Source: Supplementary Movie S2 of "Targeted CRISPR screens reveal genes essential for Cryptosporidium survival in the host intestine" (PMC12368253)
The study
The authors develop genetic tools for the intestinal parasite Cryptosporidium parvum, including inducible gene removal, and use them to ask what individual parasite genes do during infection. One is Cp23, a vaccine candidate antigen of unclear function.

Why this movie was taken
It is one of two control movies (S1 and S2) for comparison with two movies of rapamycin-treated parasites. A monolayer of human intestinal epithelial cells (HCT8) is infected with Cp23-diCRE parasites, in which rapamycin triggers excision of the Cp23 gene. Here only the DMSO vehicle was given, so the gene is not deliberately removed. Imaging was at 18 h post infection, at 37 °C. It is a single panel of phase contrast in grey, 40X objective, with no fluorescent marker: contrast comes from the cells and parasites themselves. Recordings were made at 25 frames per second for up to 1 h, and this is a short excerpt. Many frames in the file are duplicates. No clock or scale bar is visible in the frames checked.

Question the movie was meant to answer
With Cp23 not deliberately removed, what do the parasites do at this stage of infection, and do any move, how and how far?

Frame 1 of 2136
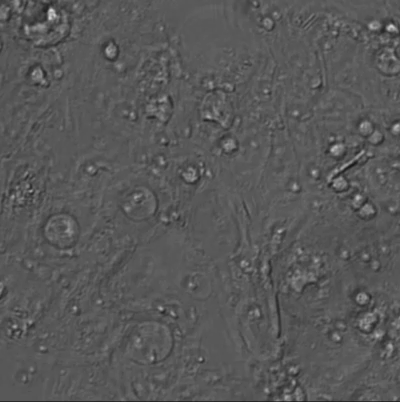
The system is a human intestinal epithelial monolayer carrying *Cryptosporidium parvum* in its asexual cycle. From other work, an invading parasite settles at the host cell's apical surface, wrapped in host membrane but outside the cytoplasm. It rounds up into a trophozoite, then a meront that divides its nuclei and forms eight merozoites, on average 12.6 h after invasion [PMC9015140]. These break out, glide on an actin-myosin motor coupled to secreted adhesins, and invade new cells. Cp23 is an antigen of sporozoites that is shed as they glide [PMC6938969], so a role in motility or egress is plausible. With vehicle only, this culture should retain Cp23 and provide the baseline for both.

At 18 h the first meronts may already have burst, so mature meronts and free merozoites can coexist. Compact, refractile bodies dot the monolayer singly and in small clusters. They are probably intracellular parasites, although without a marker some could be host vesicles or debris. Several have lumpy interiors, including one near the centre with small bodies beside it, consistent with merozoites forming. A slender, bent body beside the large refractile mass in the corner has the shape of an already free merozoite. Larger thin-rimmed discs with inner granules are more likely host nuclei with nucleoli, or vacuoles. One still frame cannot show whether any parasite is moving.

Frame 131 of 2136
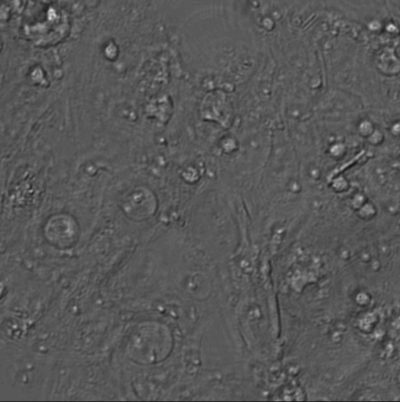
Most of the parasites stay put over this interval, as expected for stages enclosed at the host cell surface: trophozoites and immature meronts have no gliding phase. The compact bodies, singly and in clusters, keep their positions, and the monolayer holds its shape, so there is no obvious stage drift or medium flow.

Movement is slight and local. The slender, merozoite-shaped body beside the large refractile mass in the corner rocks and bends without leaving, so a probable free merozoite can rest for a long time. A tiny granule above the central lumpy body sharpens and shifts only slightly, while a faint elongated body up and to its right fades by the end, probably by leaving the focal plane. Granules in the crowded patch at the lower edge also rearrange. Such short, undirected shifts fit Brownian jostling or host vesicle traffic better than gliding, which would carry a merozoite over several body lengths.

The central body's lumpy interior changes subtly, with its small neighbours still close by. Merozoites stirring inside a mature meront is possible, but no egress is visible.

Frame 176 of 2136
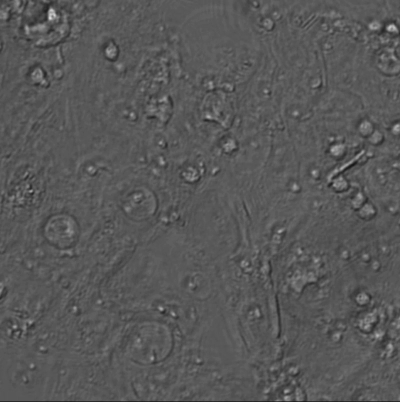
The parasite population is still mostly stationary: the round, enclosed stages hold their positions. The one change that might involve a motile stage is beside the central lumpy body, where a small neighbour edges outward by less than its own length and ends up looking slightly elongated and tilted. A newly released merozoite could begin to separate from a spent or rupturing meront this way, but a loosely attached vesicle or debris particle would drift similarly. The step is too short and slow to establish gliding, and the lumpy body itself neither collapses nor loses its contents, so egress is not shown.

The tiny granule above it stays nearly in place but dims, partly recovers and dims again. It is probably bobbing through the focal plane by thermal motion rather than propelling itself. Granules in the crowded patch at the lower edge also keep shuffling without net travel, as expected of passive jostling.

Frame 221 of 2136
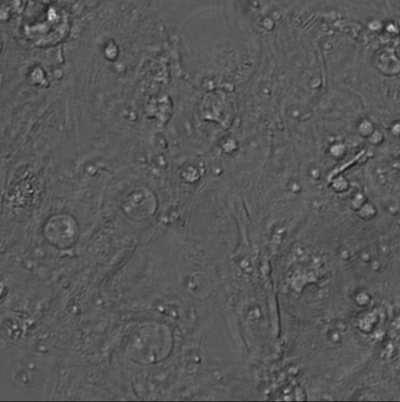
The enclosed stages remain anchored, with no meront rupturing, so motion is still limited to small bodies that pivot or change focus without travelling. The outer neighbour of the central lumpy body, tilted and slightly elongated at the start, becomes a compact, nearly round spot with a bright centre while edging outward by only a fraction of its length. A slender merozoite swinging from lying flat to nearly end-on would look like this, perhaps while pivoting on one attached end. Passive tumbling of a loose body, or a focus change in a vesicle, would do the same. This makes the earlier outward step less likely to be the start of a glide, because no sustained path has followed.

A small body above and to the left of the lumpy one also changes shading and fades in place, and a few granules elsewhere sharpen or blur. These are probably independent, thermally driven movements in depth, since the surrounding monolayer stays steady. Neither gliding nor egress is established.

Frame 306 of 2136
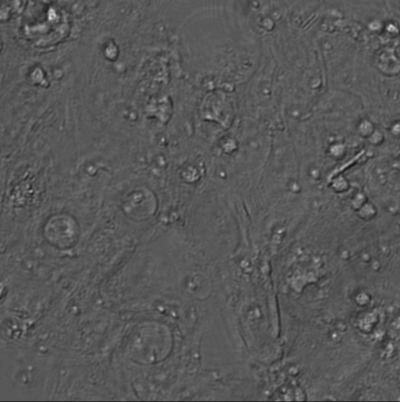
Two bodies outside the enclosed stages move, but neither glides. The outer neighbour of the central lumpy body shifts by a little over half its own length, becoming elongated and then a compact, bright-centred spot again, with a clear gap from the lumpy body. It keeps separating, so some directed drift is possible. Yet at its longest it is only about half as long as the slender free body beside the refractile mass in the corner. If it is a merozoite it is never seen lying fully flat; a short particle tumbling in slight local flow fits as well.

That slender free body, upright until now, abruptly swings to lie along the edge of the refractile mass, shifting by about one body length, and then rests there. A merozoite making a short motor-driven turn along a surface would do this, although one quick swing could also be passive.

The small body above and to the left of the lumpy one also changes, from a diffuse outline to a sharp spot, but barely travels. It is probably rotating or shifting in depth where it sits. The lumpy body stays intact, so no egress is seen.

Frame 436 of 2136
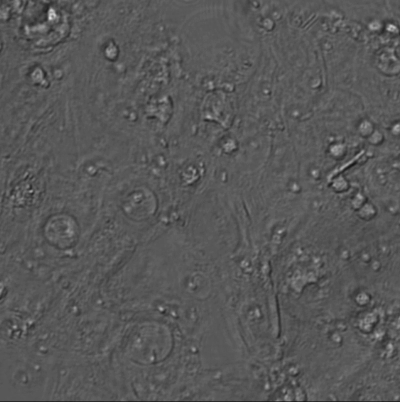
The central lumpy body now looks like a mature meront beginning to loosen. It keeps a smooth, round margin for most of the interval, but late on the margin breaks up and the contents resolve into short, curved, more separate pieces. Nearby enclosed stages stay sharp and still, so a general focus shift does not explain this. Merozoites stirring as the surrounding membranes give way is a plausible reading, but no burst or dispersal is visible, and local tilting or degeneration remains possible.

Its outer neighbour makes little further headway and turns from a compact spot into an upright, elongated body, so the earlier separation has not become a glide. A separate slender body above the meront also swings to a tilt, then shortens to a spot while shifting by less than its length. These changes fit merozoite-shaped bodies pivoting toward end-on, whether actively or through passive tumbling.

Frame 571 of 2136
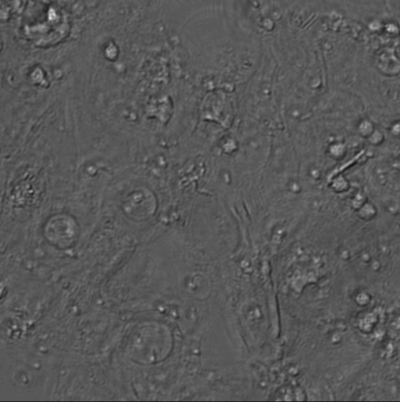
The central meront is now releasing merozoites, and at least one leaves by what looks like gliding, so this control culture shows egress and directed movement. The loosened contents first rearrange in place. A slender body then appears at the meront's lower right edge and travels outward, lying roughly along its direction of movement, to a fixed thin streak between two and three body lengths from where it emerged. By the end a second slender body projects from the same side, and the round meront has become an open cluster of short rods. This makes degeneration or tilting, which I left open earlier, much less likely.

A second, independent glide occurs far from this meront. The slender body resting against the refractile mass in the corner slips lengthwise along its edge, bends round and leaves it, covering two to three body lengths before curling beside the next compact body. It was free before the central meront opened, so it came from some earlier egress. Neighbouring enclosed parasites stay put, arguing against bulk flow; the merozoites' actin-myosin motor probably drives both glides, which greatly exceed the outer neighbour's turning in place. Most merozoites remain clustered, so release appears staggered rather than a single explosive burst.

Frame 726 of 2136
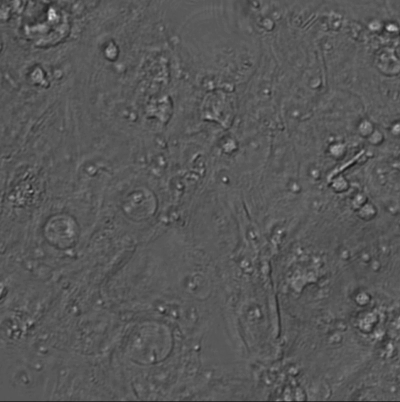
A second merozoite has now left the opened meront and overtakes the first, which strengthens the case that gliding drives departure. It detaches early from the meront's lower right and travels lengthwise along the first one's route, reaching the fixed streak within about half the interval. The first emigrant is then lying along the streak's far end. The second probably crosses the streak just above it, bends, and continues to a column of refractile bodies about five body lengths from the meront, while the first shortens where it lies into an oval, bright-centred spot, about four body lengths out. Two merozoites on the same ground thus behave differently: one keeps gliding while the other stops and tilts. The oval could be pausing on a host cell, but invasion cannot be shown.

The merozoites left behind keep flexing and sliding over one another. One extends from the lower left of the cluster as a long rod, then gives way to a bright-centred spot, probably by swinging end-on rather than leaving. The earlier outer neighbour also switches from rod to spot without travelling. The enclosed stages stay still.

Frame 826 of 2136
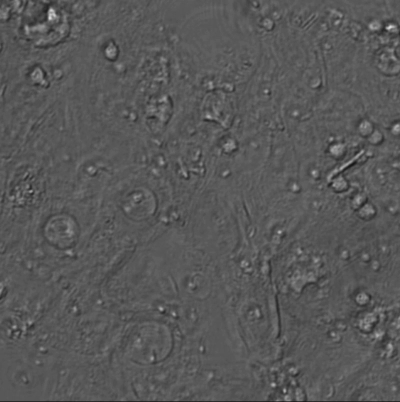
A third merozoite leaves the meront, and this is the clearest gliding so far. The bright-centred body at the cluster's lower left goes early. It reappears as a slender rod passing the small pair of bodies below the meront, then crosses open monolayer to about five body lengths from its start. I was wrong to read that body as simply pivoting; it was probably lifting or reorienting just before departure.

The rod stays roughly aligned with its path, which bends gently and is covered in fairly even steps. Enclosed parasites do not move, and this merozoite takes a different direction from the first two. Self-propulsion, probably by the actin-myosin motor gripping through secreted adhesins, therefore fits better than flow. Two others move at the same time on their own headings. The second emigrant leaves the refractile column as a curved rod and slips about two body lengths toward the upper end of the long dark thread, where it is lost. The merozoite in the corner resumes bending, reverses its heading and moves toward the edge of the field.

The outer neighbour again swings between spot and rod without travelling. The remaining merozoites also rearrange, and a rod stands out on the cluster's left side by the end. No invasion is visible.

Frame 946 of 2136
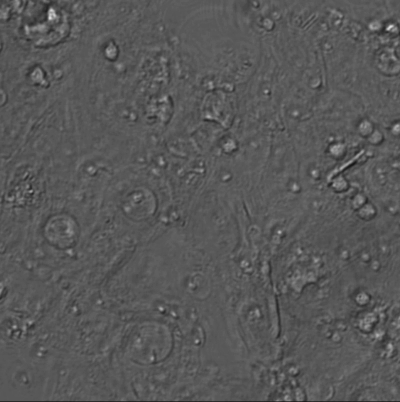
The meront keeps shedding merozoites one at a time, with two more now leaving from the side opposite the earlier exits. The rod standing out on the cluster's left side probably supplies one: a curved slender body slides out along the cluster's upper left. A second tilts upright at the upper right, then follows. Each ends roughly one body length clear, and both look fainter and broader, probably because they rise or sink out of focus as they cross uneven host surfaces. They move more slowly than the third merozoite did, so motor-driven crawling is likely but drift is not excluded.

The third merozoite keeps gliding for about three more body lengths. It passes between the small bodies above the large round disc, bends round the disc's side and comes to rest curved against a small granule, so its whole journey from the meront spans about eight body lengths. Such a long, curving path along local obstacles fits a cell gripping the surface. Beyond the fixed streak, the oval emigrant becomes a broader ring, through tilting, focus or rounding; invasion is not demonstrated.

A few short rods remain together, while the outer neighbour still only pivots and the enclosed stages stay anchored.

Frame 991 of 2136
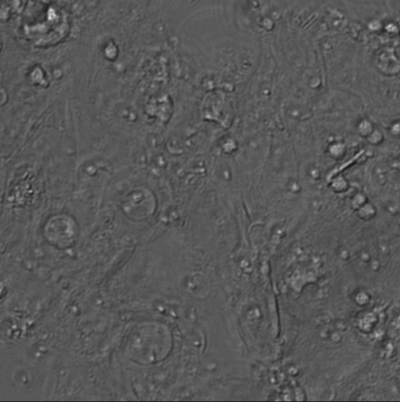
The meront's release has slowed: the remaining short rods keep their arrangement, and no further merozoite can be followed away from them. The two that left on the upper side stay about one body length clear. One remains a curved outline, while the faint neighbouring body resolves late into a compact spot with little displacement, probably by tilting end-on. They may be pausing before another bout of motility or resting loosely on the host surface.

The outer neighbour turns from a slanted oval into an upright rod, again pivoting in place. Beyond the fixed streak, the ring-like emigrant opens into a wider curved arc. This weakens the idea of stable rounding after invasion and suits a bending or reorienting cell better, although its identity is uncertain.

Several small bodies appear late around the cluster and elsewhere, but without traceable paths they could be particles coming into focus rather than newly released merozoites. The enclosed stages stay anchored.

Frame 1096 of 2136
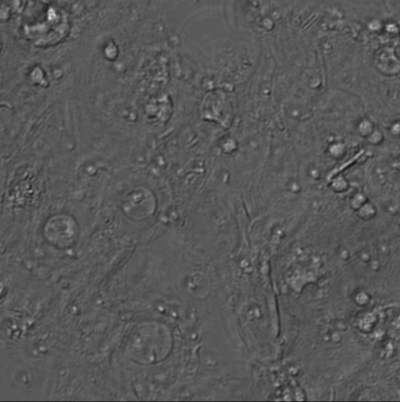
Motility continues mainly as reorientation among the merozoites already released, rather than as fresh release. The curved merozoite on the meront's upper side stays bent for most of the interval, then becomes more upright and ends as a straight, slanted rod up to one body length farther out. Its neighbour goes from a compact spot to an oblique rod almost in place, supporting the earlier reading that it had tilted. Resting, pivoting and then a short step suit merozoites partly attached to the host surface, with the motor engaging intermittently; passive rocking could explain the neighbour.

The probable third merozoite, near the large round disc, turns from a curve to a slanted rod and then a kinked outline without a further long glide. Beyond the fixed streak, the arc opens into a shallower bend, further weakening invasion-related rounding. The outer neighbour only rocks. The remaining rods and enclosed stages stay put, and no new exit or invasion is visible.

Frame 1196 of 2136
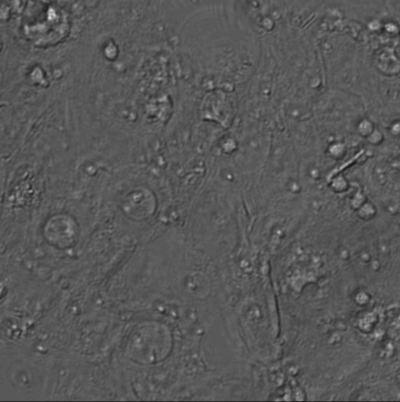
One merozoite on the opened meront's upper side has resumed sustained gliding, so its earlier stillness was a pause rather than the end of motility. The slanted rod first edges toward the neighbouring granular body, then turns upright and passes along that body's outer edge, bending with it, and continues beyond it. It covers about three body lengths, roughly aligned with its path, and is faint by the end. The granular body and enclosed stages stay still, which weakens the drift I left open when this cell first emerged. An actin-myosin motor engaging intermittently with the host surface is the probable cause; the curved route may follow local surface relief.

Its neighbour tips from rod to spot to a paired outline, which then separates into two bodies: one stays where it was, while a slender one moves off to stand just above the remaining rods. Two merozoites had therefore probably been lying over each other. The probable third merozoite also moves again, slipping about one body length from its resting granule to another, where it merges with a granular patch. The outer neighbour again swings end-on, while the curved emigrant beyond the streak straightens in place. The remaining cluster keeps its arrangement, with no clear new exit or invasion.

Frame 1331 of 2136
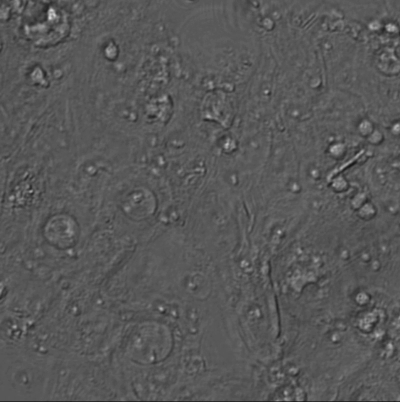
Another merozoite appears to glide away from the opened meront, and this one stops at another structure. The slender body standing just above the remaining rods turns toward the compact granular body nearby, travels to it lengthwise, lies against its side by mid-interval, and then can no longer be told apart from it, a trip of a little over one body length. A bright spot then stands at the edge where it arrived, and the granular body's interior becomes brighter and more streaked without the body itself moving, so the merozoite is probably lying over or against it. This could be a search for an attachment site, but overlap in depth is equally possible, and neither entry nor rounding up is shown.

On the meront's other upper side, a second slender body sharpens, swings from upright to flat and shifts by less than its length, which suits pivoting better than gliding. The outer neighbour likewise turns from a spot through a flat rod to an upright one, with only a slight step outward. The last clustered rods keep their arrangement, perhaps held by residual meront material, and the enclosed stages stay anchored.

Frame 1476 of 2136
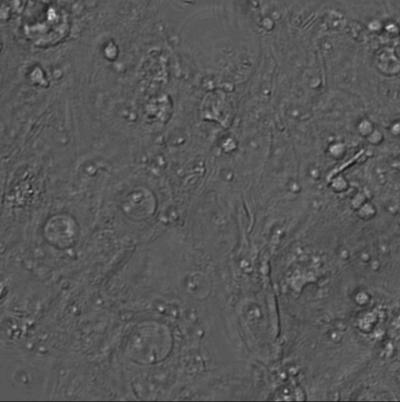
The bodies around the opened meront are mostly turning in place, with no clear new glide. The meront's outer neighbour shows this best: it goes from a rod to a near end-on spot, stands upright, leans the opposite way, lies almost flat and then becomes a spot again. In the related parasite *Toxoplasma*, the gliding motor also drives twirling on one end, but free tumbling is the simpler reading here. The body is only about half as long as the merozoites that glided, and since the meront slowed its release its wandering has been random, with no steady heading. It finishes about half its length closer to the meront, which further weakens my earlier suggestion that its slow outward steps were directed. It may be a short particle, or a merozoite that is not gripping.

The last clustered rods keep their arrangement, so release still appears stalled. The merozoite that reached the compact granular body does not visibly re-emerge, but whether it stayed, left out of focus or entered remains unresolved. Small bodies near the large round disc and in the lower crowded patch shift or sharpen without traceable paths. The enclosed stages stay anchored.

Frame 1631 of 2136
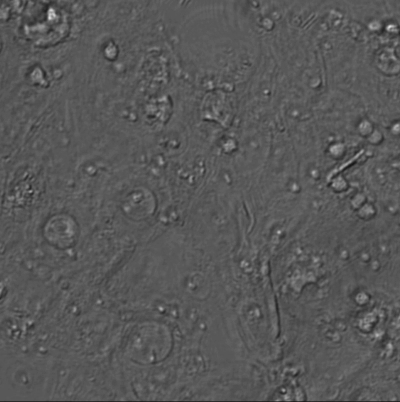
The last merozoites on the opened meront are not inert: they hold their arrangement for most of the interval, then rearrange late. Their long, nearly parallel rods give way to several short pieces and bright spots in the same place, as they would if merozoites tilted end-on or bent. None can be followed away, so this may be renewed motor activity before departure or passive loosening of residual meront material. Either way, it weakens my idea that this material was holding them firmly.

The merozoite that reached the granular body probably is still there and still mobile. A bright spot separates at the body's upper edge, lengthens into a short slanted rod and ends as a faint spot just outside it, away from where the merozoite first arrived, while the granular body itself becomes smoother. A slender cell creeping over the structure would do this, which argues against entry and rounding up, though its identity is inferred.

The outer neighbour again swings from spot to upright to slanted rod without travelling. Farther off, toward the large lumpy body, a slanted rod shortens to a bright spot and ends closer to its small companion. The enclosed stages stay anchored.

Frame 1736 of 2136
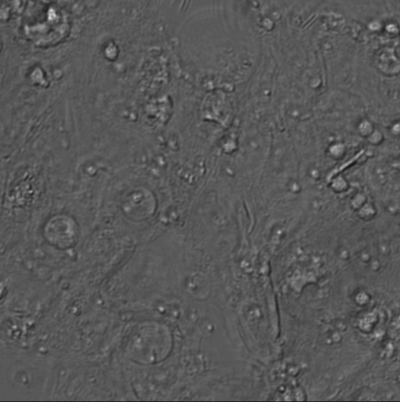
Release from the opened meront stays stalled: the late loosening of its last merozoites has not led to a departure. The short pieces and spots remain in the same patch with only small changes in arrangement, so renewed motor activity before exit now looks less likely than tilting or passive settling, perhaps among residual meront material.

The outer neighbour stays a slanted rod, shortening only toward an oval by the end, with a shift of less than its length, in keeping with its long record of turning nearly in place. A small rounded body beside the largest round disc moves away from the disc by about its own width, in slow steps. It never shows a slender outline aligned with its path, so a drifting particle or an end-on merozoite fits as well as gliding, and it cannot be linked to an earlier emigrant.

Small bodies below the large granular patch resolve into separate spots almost in place, probably by moving in depth. The enclosed stages remain anchored, and neither new egress nor invasion is visible.

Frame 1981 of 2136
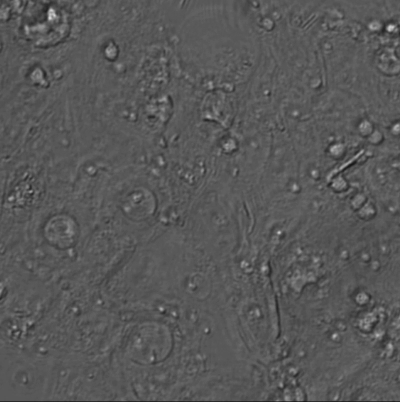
Motility in this control has settled back into pivoting and jostling, with no new release, long glide or invasion visible. The opened meront's last short pieces keep their arrangement, so its release now looks incomplete. These merozoites may be spent, poorly motile or caught in residual material. Its outer neighbour goes from a slanted spot to an upright, elongated body with a step of less than its length, and nearby small bodies also turn upright almost in place.

The small rounded body beside the largest round disc rests for most of the interval, then late edges back toward the disc by about half its width. This reversal weakens the gliding option I left open and favours a drifting or tethered particle. The body beside the long dark thread, probably a host cell border or fibre, lengthens and then becomes a bright spot again, while a small pair near the large granular cluster repeatedly reshapes without leaving. Tilting or movement in depth would explain both. The enclosed stages stay anchored.

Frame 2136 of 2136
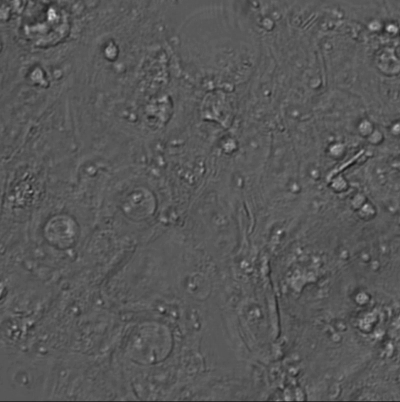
The movie ends with the free bodies turning or making short steps rather than gliding. The outer neighbour of the opened meront, an upright rod at first, leans, flattens toward a diagonal, then turns upright again while working about one of its own short lengths toward the fixed streak. Its turning is not tied to its path, so passive tumbling is now the better explanation, though a weak intermittent grip is not excluded. Above the meront, a slanted rod swings flat early and then lengthens and shifts away from its companion by about a third of its length, which tilting or weak gliding could produce.

The small rounded body beside the largest disc drifts back by at least its width, supporting a loose or tethered particle. The first emigrant still lies beside the streak as a slender, unrounded body, so it has not visibly invaded. The meront's last pieces and the enclosed stages stay put.

Overall, this vehicle control shows one meront releasing merozoites in stages, with the clearest glides lasting several body lengths, then pauses and pivoting; a merozoite already free elsewhere glided too. Invasion was never demonstrated, and Cp23's contribution can be judged only against the rapamycin-treated movies.

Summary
Enclosed *Cryptosporidium* stages sit at the host cell surface while meronts mature into slender merozoites, which must exit and find new cells. From other work, an actin-myosin motor coupled to secreted adhesins drives their gliding. I time events by frame number, because duplicated frames make elapsed time uncertain.

The central meront stayed compact until about frame 420, and its margin broke up by 436. Merozoites then left singly: two from the lower right (436–726), one from the lower left (726–826) and two from the upper side (826–946). The second overtook the first at the streak and covered about seven body lengths by 800; the third covered about eight by 946. Release then slowed. One upper-side merozoite paused and then glided about three body lengths (1096–1196), and another slender body moved a little over one, to a granular body (1196–1331), where a rod later shifted along the edge. A merozoite free from the start, in the corner of the field, glided independently (461–565, and again 773–841). After 1331, turning and short steps predominated. The last rods became short pieces and spots by 1631 and remained to 2136. Enclosed stages stayed anchored, arguing against bulk flow or stage drift.

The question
Partly answered. With Cp23 not deliberately removed, most parasites stay enclosed and immobile, while one meront opens and sheds merozoites in stages (frames 436–946). Released merozoites, and one already free, glide roughly lengthwise in differing directions, for about one to eight body lengths, with pauses. Frames 726–946 and 1096–1196 show this best. The other vehicle control (Movie S1) likewise shows a compact meront opening and slender merozoites spreading from it. Some small bodies only turn, especially the outer neighbour, which ends about three of its own short lengths from its starting place, less than two merozoite lengths.

Distances are in merozoite lengths without a scale bar, speeds in real time are unreliable, and a few identities are inferred where bodies overlap. Invasion is not shown; the first emigrant was still slender beside the streak at the end. One meront cannot define normal variation, and Cp23's role requires the rapamycin movies.

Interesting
1. Release was staggered and left several bodies behind. Merozoites may activate their motors individually, or residual material may hold some back. I am fairly sure of the stagger, but not of the cause. Higher-speed imaging with a membrane marker and a viability dye, with and without an actin inhibitor, could separate these.

2. The outer neighbour switched repeatedly between rod and spot. It drifted outward before the meront opened, but then wandered randomly, with steps unrelated to its long axis, and it is about half as long as the gliding merozoites. A tumbling particle is more likely than a gripping merozoite, with moderate confidence. A merozoite marker, three-dimensional tracking and motor inhibition would test this.

3. A lumpy, meront-like body close to the opened meront stayed intact throughout. Egress may be timed within each meront rather than triggered by a neighbour's rupture. Confidence is low, because its stage is unknown and only one egress was seen. Nuclear and calcium reporters across many neighbouring meronts could test this.

